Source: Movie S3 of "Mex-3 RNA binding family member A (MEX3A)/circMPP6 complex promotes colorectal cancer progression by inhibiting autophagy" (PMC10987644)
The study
The authors examine the RNA-binding protein MEX3A in human colorectal cancer cells, including how its predicted intrinsically disordered regions (IDRs) affect its behaviour in the cytoplasm. They compare EGFP-tagged full-length MEX3A, an IDRs construct, and a construct with the IDRs deleted, in two cell lines.

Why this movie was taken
It is one of six fluorescence recovery after photobleaching (FRAP) recordings. Here live DLD-1 colorectal cancer cells express EGFP-MEX3A-IDRs, a truncated construct apparently made of the IDRs; its exact extent is not given in the text. Green is EGFP, marking the tagged protein. The single panel is a close-up of one cytoplasmic EGFP-positive body, which the authors call a droplet. Methods: Zeiss LSM880 confocal, bleaching with the 488 nm laser at 90% power for 30 s, then imaging every 0.5 s for 6 min. No clock or scale bar is visible in the frames supplied; many frames in the file are duplicates, so playback speed is not real time.

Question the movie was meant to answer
What happens to the EGFP signal of this body, in brightness and distribution, after it is bleached?

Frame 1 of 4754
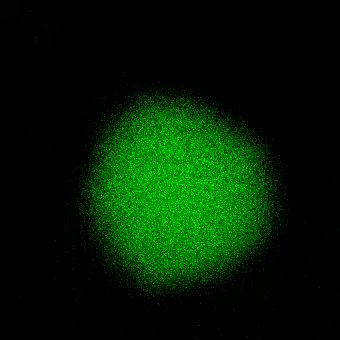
The DLD-1 cell has gathered the EGFP-tagged IDR fragment of MEX3A into a dense cytoplasmic body. Full-length MEX3A binds RNA through KH domains and carries a RING ubiquitin-ligase domain. Its disordered stretches have no fixed fold, and in other RNA-binding proteins such regions make many weak, short-lived contacts that can condense protein into droplets while molecules still come and go. How much of the folded part this construct keeps is not stated, so RNA may or may not help hold the body together.

The body now appears intact and probably unbleached: EGFP fills it almost evenly, with no dark spot, hollow core or shell. It is roundish but slightly flattened on one side, which fits a droplet under surface tension pressed by neighbouring structures, though a gel or aggregate can also look round. The surrounding cytoplasm is nearly black, so the fragment is strongly concentrated here, although a dilute pool could lie below detection at this gain.

The laser will permanently destroy EGFP fluorescence without removing the protein. Any returning signal must therefore come mainly from unbleached molecules moving within the body or entering from the cytoplasm. Fast return would indicate mobile protein, and little return would indicate trapped protein or an exhausted fluorescent supply.

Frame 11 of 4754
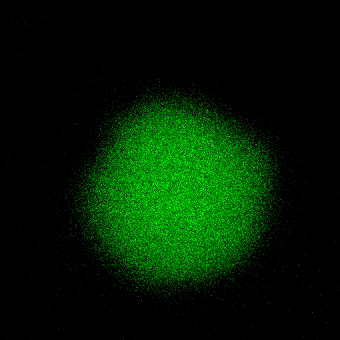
The IDR body still holds its EGFP-tagged protein in an almost even distribution, with no bleached hole and no clear loss of overall brightness. These frames therefore still look like the baseline, and they say nothing yet about how fast the fragment moves. An even signal would persist whether molecules were constantly swapping places or locked in position, because exchange between equally fluorescent molecules is invisible until some are bleached.

The body's outline has changed slightly: its upper-left shoulder has drawn in, while the neighbouring left flank reaches a little further out. The body is probably being jostled or gently deformed by the crowded, motor-stirred cytoplasm, though a small rotation or focus drift would look similar. The change is too small to show that the body is liquid. It has stayed in one piece, with no visible fusion, budding or dissolution.

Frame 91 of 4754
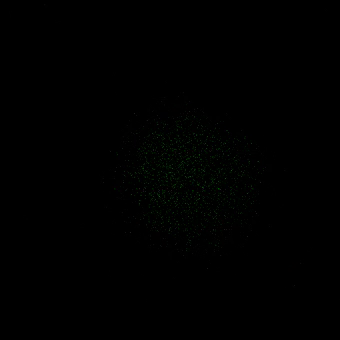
The laser has bleached nearly all the EGFP in this section of the IDR body, and a faint signal is now starting to return. Less than 1% of the starting brightness is left at first, as scattered photons, and by the current frame, about 6 s later at 0.5 s per image, the centre has climbed to roughly 4%. The glowing section covers only about half the body's former area, with the loss mainly along its lower and left sides. The fragment has probably not dispersed, but the body may have shrunk, moved through focus, or kept margins that are still dark.

With no bright half left in this plane, new fluorescence should come from the cytoplasm or from unbleached parts of the body above and below. The signal rises throughout the glowing interior, with no bright rim creeping inward. That fits entering molecules mixing faster than they arrive, or supply from out of focus, though so few photons could hide a weak rim. I earlier called bleaching permanent, but some EGFP can recover from reversible dark states over seconds (PMC4169462), so this small early rise does not yet prove exchange.

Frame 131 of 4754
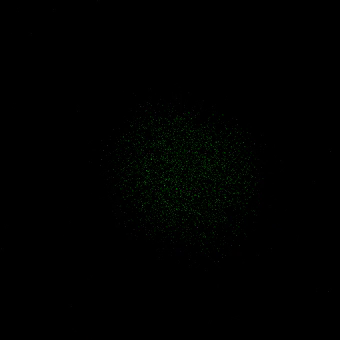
The IDR body keeps regaining EGFP signal, so fluorescent fragment is probably still reaching this plane while bleached copies leave or stay behind. Photons become denser across the glowing area, and the centre nearly doubles, from about 4% to 7% of its starting brightness. If each new image is 0.5 s apart, this took about 3 s. The glowing section stays near half the body's former area, so its missing margins have not yet returned.

With more photons, there is still no bright rim; the signal is slightly stronger in the middle and thins toward the edge, a little more than before bleaching. That weakens the idea of molecules creeping slowly inward from the surface, and fits fast internal mixing, supply from above and below, or more glowing protein through the body's thicker centre. EGFP returning from dark states would also brighten the body everywhere at once, and can last seconds, so it remains a rival explanation. The cytoplasm stays nearly black, so any pool feeding the body must be dilute.

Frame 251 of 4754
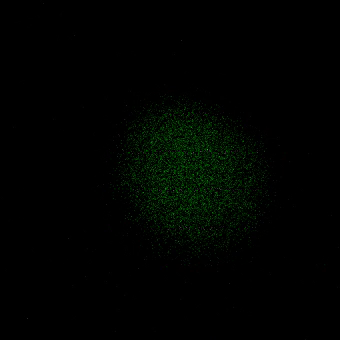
The IDR body is still regaining fluorescent fragment, and the rise is now clear: over roughly 9 s the centre goes from about 7% to 18% of its starting brightness, still far dimmer than before bleaching. EGFP returning from dark states can take seconds, so it may still contribute, but the continued climb makes arrival of unbleached molecules more likely as the main source.

There is still no bright rim, and the fall in signal toward the edge is now no stronger than it was before bleaching. Molecules entering from the cytoplasm therefore probably spread through the body faster than they accumulate at its surface, although supply from above or below would look similar. The glowing section is also widening, though it still covers under 60% of the body's former area. Refilling of dark margins, regrowth of a body shrunk by the bleach, or slow movement through focus could each widen it. The 30 s bleach probably also darkened fragment passing through from the cytoplasm, so slow or incomplete recovery could partly reflect a depleted supply.

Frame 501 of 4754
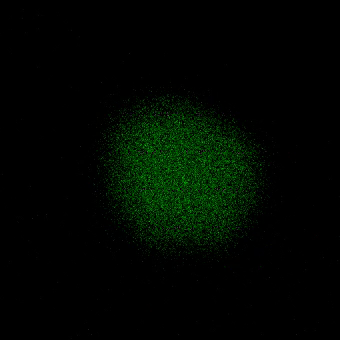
The IDR body is still taking up fluorescent fragment, with no plateau yet: over roughly 19 s at the earlier pace, its centre rises from about 18% to 41% of the starting brightness. A steady rise over tens of seconds weakens reversible dark states as the main source, and newly made EGFP would mature too slowly to matter. Exchange with unbleached protein is now the better explanation, which means at least part of the fragment is mobile.

Signal still builds throughout, with no bright rim, so internal mixing probably does not limit recovery. Supply may: a dilute cytoplasm must deliver many molecules to refill so concentrated a body, and fluorescent fragment must replace dark copies that leave. Unbleached layers above and below could also contribute. The glowing section also widens by about a tenth, chiefly on the left, where its edge moves outward even relative to the body's own brightness. It is therefore not just a dim margin becoming detectable; the body may be growing or refilling there, or rising through focus. The flattened upper-right flank persists.

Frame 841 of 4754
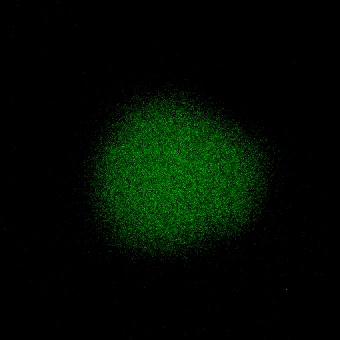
The IDR body is still exchanging protein, and its EGFP signal climbs further over this interval, about 26 s at the earlier pace: the centre goes from about 41% to 55% of its starting brightness. The gain is gradual and fills the whole interior, again without a bright rim. Fluorescent fragment is therefore probably still arriving and mixing inside, with no convincing plateau from which to judge a trapped fraction.

The glowing section widens by about a sixth, so the total signal rises more than the centre alone, by about 60%. The body also changes shape more than before: it turns angular, rounds up again, then fills out at its lower left while its right side tapers and its lower-right flank flattens. A soft condensate pushed by moving cytoplasm and relaxing under surface tension would do this, but an irregular, stiffer body turning through the focal plane could too. Movement through focus could also widen the section, but it does not easily explain a uniform interior becoming brighter throughout these shape changes.

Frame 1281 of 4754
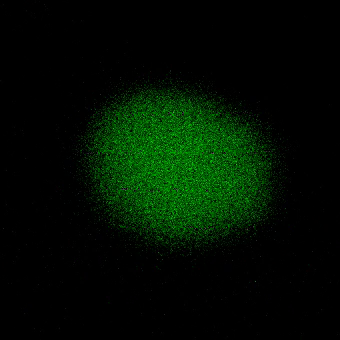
The IDR body is still replacing bleached fragment with fluorescent copies, but the pace is slowing: over roughly 33 s at the earlier estimate the centre brightens from about 55% to 67% of its starting level, with most of that gain in the first dozen seconds. The total signal rises by about a third and does not stall, because the glowing section keeps widening as well. Slowing at the centre is expected as exchange proceeds, because more of the molecules leaving are themselves fluorescent, and a shrinking unbleached supply would add to it. The slow stretch could be an approaching plateau or just a pause. Signal still fills the body throughout, without a bright rim.

The body also stretches into a tilted oval, becomes compact again, then ends broader from side to side. A soft condensate squeezed by moving cytoplasm could do this, as could a stiffer body rocking through focus. Its flattened upper-right flank survives each change, which suggests a lasting neighbour or a resistant surface, since a free liquid drop should round up. Shape alone therefore does not establish fluidity.

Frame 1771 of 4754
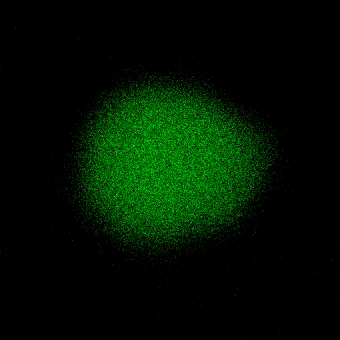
The IDR body is still gaining fluorescent fragment, but slowly: over about 37 s at the earlier pace, its centre brightens from about 67% to 75% of its starting level, and its total signal, helped by a still widening section, rises by about a fifth. Both gains are well above the flicker between images. The slow stretch I noted last time was therefore not a plateau. Continued gain this late may mean that exchange has a slow component, limited either by release of dark copies from a tightly bound network or by a sparse supply of unbleached protein. The body remains dimmer than at the start, so an immobile fraction cannot yet be told from slow exchange. The gain is still spread throughout, without a bright rim.

The body becomes compact, then its right side draws to a blunt point, rounds off and tapers again, flattening at lower right by the end. It took a similar shape earlier. That recurrence hints at a lasting neighbour or attachment pressing or pulling on a soft body, or at a stiffer, irregular body rocking through focus, more than at random buffeting of a free drop.

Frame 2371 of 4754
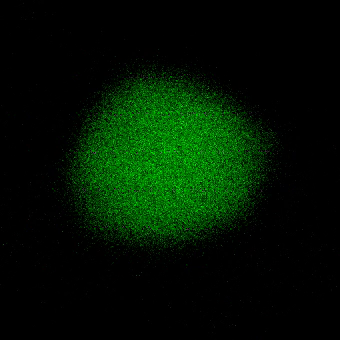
The IDR body is still gaining fluorescent fragment, more slowly than before: over about 45 s at the earlier pace, its centre rises from about 75% to 79% of the starting brightness, and its total signal by about a tenth. The centre's gain is small enough to be masked by flicker from image to image, but it is there across the whole stretch. Fluorescent copies therefore still arrive slightly faster than they leave or are bleached by imaging, so exchange is approaching balance without having reached it. The glowing section also widens a little, which could be slow growth of the body or movement through focus.

The body is still dimmer than before bleaching. Some fragment may be locked in a long-lived network, but a fully mobile body would also stop short if the 30 s bleach destroyed much of the cell's fluorescent supply. Signal stays even inside, without a rim or dark core, so no trapped zone is evident.

The right side blunts, rounds and tapers again, the lower left bulges and retracts, and the upper-right flank stays flattened. This repeated return favours a lasting constraint or rocking through focus over free-drop relaxation.

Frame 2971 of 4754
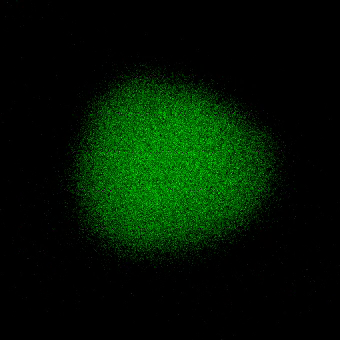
The IDR body comes closer to balance: over roughly another 45 s at the earlier pace, its centre gains only about two points, to 81% of the starting brightness, while its total EGFP rises by about 7%. Most of that larger rise comes from a wider section, with the outline moving outward mainly along its lower side. Fluorescent fragment may still be joining the body, or the plane may be passing through a broader part of it; a nearly steady centre fits either.

A near-plateau at the centre does not mean that exchange has stopped, because fluorescent fragment leaving and arriving at equal rates would look the same. The absence of fading means imaging destroys little EGFP, or incoming fragment replaces what is lost. The body is still dimmer than before bleaching, so some fragment may be trapped, but a depleted fluorescent supply remains an equal contender.

The body's left flank straightens, it rounds and broadens, then it becomes a blunt wedge tapering to the right. This reversible change again fits a soft body under local pushing or a stiffer one rocking through focus. It stays in one piece, with no dark core left behind.

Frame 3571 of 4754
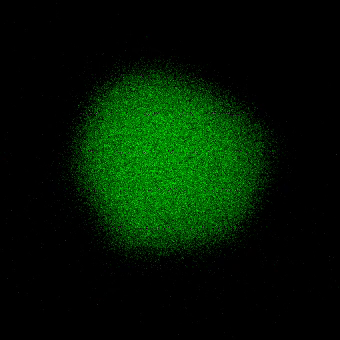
The IDR body's centre is now almost level, ending this third stretch of about 45 s near 83% of its starting brightness, with any gain too small to separate from flicker. Its section keeps widening, however, and has regained the area it had before bleaching, so the total EGFP in the plane rises by another 7%. The body is thus adding fluorescent material at its edges or showing a broader part of itself to the plane, rather than becoming denser with bright fragment at the centre.

At equal area, the body holds about 83% of its former signal, so the shortfall no longer comes from a smaller section. If the cause is trapped fragment, those dark copies must be spread finely, because the interior shows no dark patch or core. A drained fluorescent supply would give the same even dimness. An unbleached body in the same cell could help separate the two, but none is in view.

The body rounds, flattens along its lower edge, pushes out at lower right, then draws in at lower left. Its sloping upper-right flank softens during the rounding and then returns, which again fits either a lasting neighbour pressing on a soft body or a stiffer one rocking through focus.

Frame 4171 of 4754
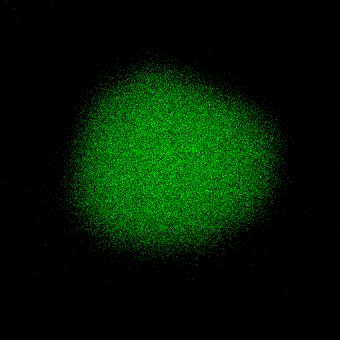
The IDR body's centre has reached its plateau, near 83% of the starting brightness, with no change beyond flicker across about 45 s and no dark patch inside. The total EGFP in the plane still rises by about 6%, because the section grows to some 7% larger than before bleaching. A section that overshoots its original size cannot be explained by refilling alone: the body has either swollen or presented a broader part of itself to the plane.

Any trapped fragment would have to stay bound for minutes. A steady loss to imaging could also cancel a small continuing recovery, so a flat centre alone does not prove that a fixed fraction is immobile.

The body's outline keeps shifting while its central brightness holds: the left side is pushed out, straightens as the right tapers, and then the upper-left shoulder draws in as the right side fills out, leaving a broader body. The upper-right flank stays sloped throughout. These changes fit a soft body being pushed, or a stiffer one thicker than the optical section turning in place.

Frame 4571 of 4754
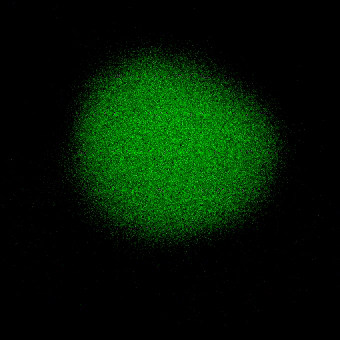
The IDR body is now on a plateau in every respect: over roughly another 30 s at the earlier pace, neither its centre nor its total EGFP changes beyond flicker, and its section stays about 8% larger than before bleaching. Recovery has therefore been partial in brightness: at least some fragment is mobile, while the remaining shortfall could be long-bound dark copies, a supply drained by the bleach, or both. Because the laser darkened nearly the whole section at once, the recovery mainly reports fragment entering that section. It says little about how freely molecules move inside the body, which bleaching only half of it would test better (PMC9758202).

The whole body meanwhile shifts upward by about a tenth of its width, carried by the cell, its cytoplasm or stage drift. It briefly becomes a wedge, its lower left pushed out and its right side tapering, then the lower left draws in and it rounds again. Its upper-right flank stays sloped. This fits a soft body yielding to cytoplasmic pushing, or a stiffer one rocking through focus, so shape still does not settle whether it is liquid.

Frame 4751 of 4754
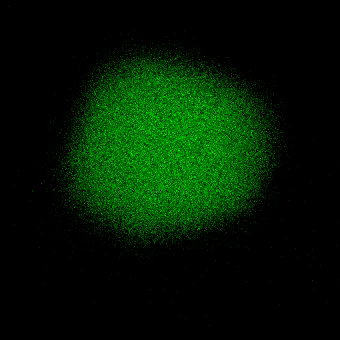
The IDR body ends the recording on its plateau: over about another 13 s at the earlier pace, its central EGFP shows no change beyond flicker, its total rises by under 2%, and its interior stays even. The answer here is therefore partial recovery. The centre regained half its starting brightness by about 50 s and three quarters by about two minutes, then crept to about 83% and has been level for the last minute and a half. The total in the plane rose for longer, to about 90%, because the section widened to slightly more than its original area. At least some fragment probably exchanges, but a long-bound fraction and a drained fluorescent supply remain unseparated. What the IDRs contribute cannot be judged from this body alone; that needs the full-length and IDR-deleted recordings.

The body's lower-left flank first draws in, becoming nearly straight or slightly indented as the right side tapers, then pushes out again while the upper-left shoulder retreats. A free drop would not hold an indented edge, so a neighbour probably presses on a soft body, unless a stiffer, irregular one is turning through focus.

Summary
The DLD-1 cell concentrates the EGFP-tagged IDR fragment of MEX3A in a dense cytoplasmic body. Before bleaching, the fragment fills it almost evenly (frames 1–11). The laser then darkens over 99% of its EGFP in this plane, and the glowing section that remains covers only about half the former area. Fluorescence returns within seconds and rises throughout the interior. The centre reaches about 18% of its starting brightness at 18 s (frame 251), half at about 50 s, 67% at about 96 s (frame 1281) and 75% at 133 s (frame 1771). It then creeps to about 83% by 270 s (frame 3571) and stays level. The section widens throughout, ending about 9% larger than before bleaching, so the total signal climbs for longer, to about 90%. These times assume 0.5 s per image.

At least part of the fragment is therefore probably mobile, with bright copies replacing dark ones. Weak, multivalent IDR contacts, known in other RNA-binding proteins, could hold such a body together while molecules exchange, but the movie does not show those contacts. The outline keeps deforming without visible fusion, splitting or dissolution.

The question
After bleaching, the body regains most of its EGFP signal, quickly at first and then more slowly, and its centre levels off at about 83% of its starting brightness. The signal returns across the whole interior, with no bright rim and no lasting dark patch, while the glowing section grows back from half its area. Frames 1, 91, 251, 1281, 3571 and 4751 show this. When the section has regained its original area (frame 3571), the total is also about 83%, so a smaller section does not explain the shortfall. Long-bound fragment, a supply drained by the 30 s bleach, or a focus change still could. Near-total bleaching says little about mixing inside, and whole-body recovery alone does not prove phase separation (PMC9758202).

The companion recordings, one body each, help with the IDRs. An IDR-deleted body in DLD-1 cells regains only about 18% at its centre, and about 1% in the first 23 s. A full-length body in the same line regains about 55%, and an IDR body in SW480 cells about 58%. If the bleach was equal, EGFP reviving from dark states contributes little here, and the IDR fragment is much more exchangeable than protein lacking the IDRs. Single bodies do not establish the size of that difference.

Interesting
First, the glowing section halves across the bleach and then regrows past its original size. The companion bodies also look smaller just after bleaching, by varying amounts. Dimness alone does not produce this. The body may shrink under the laser and recover, its margins may refill last, or it may move through focus. I am confident of the change, not its cause. Z-stacks with a second, unbleached label on the body would tell.

Second, the body refills strongly although the visible cytoplasm stays nearly black, and without an inward-moving rim. A large, dilute pool may feed it, or unbleached layers above and below. Internal mixing may be faster than entry, making release, binding or supply the limiting step; axial supply could look the same. My confidence is moderate. Photoconverting only the cytoplasmic pool, and half-bleaching bodies of different sizes, would test these.

Third, the body repeatedly draws out, flattens and rounds, and wanders across the field with a reversal, while its upper-right flank usually stays sloped. A neighbour or attachment may press on a soft body, but a stiffer one rocking through focus, with cell or stage drift, could do this. My confidence in softness is low. Three-dimensional imaging with labelled cytoskeleton and organelles, with and without cytoskeletal drugs, would help.

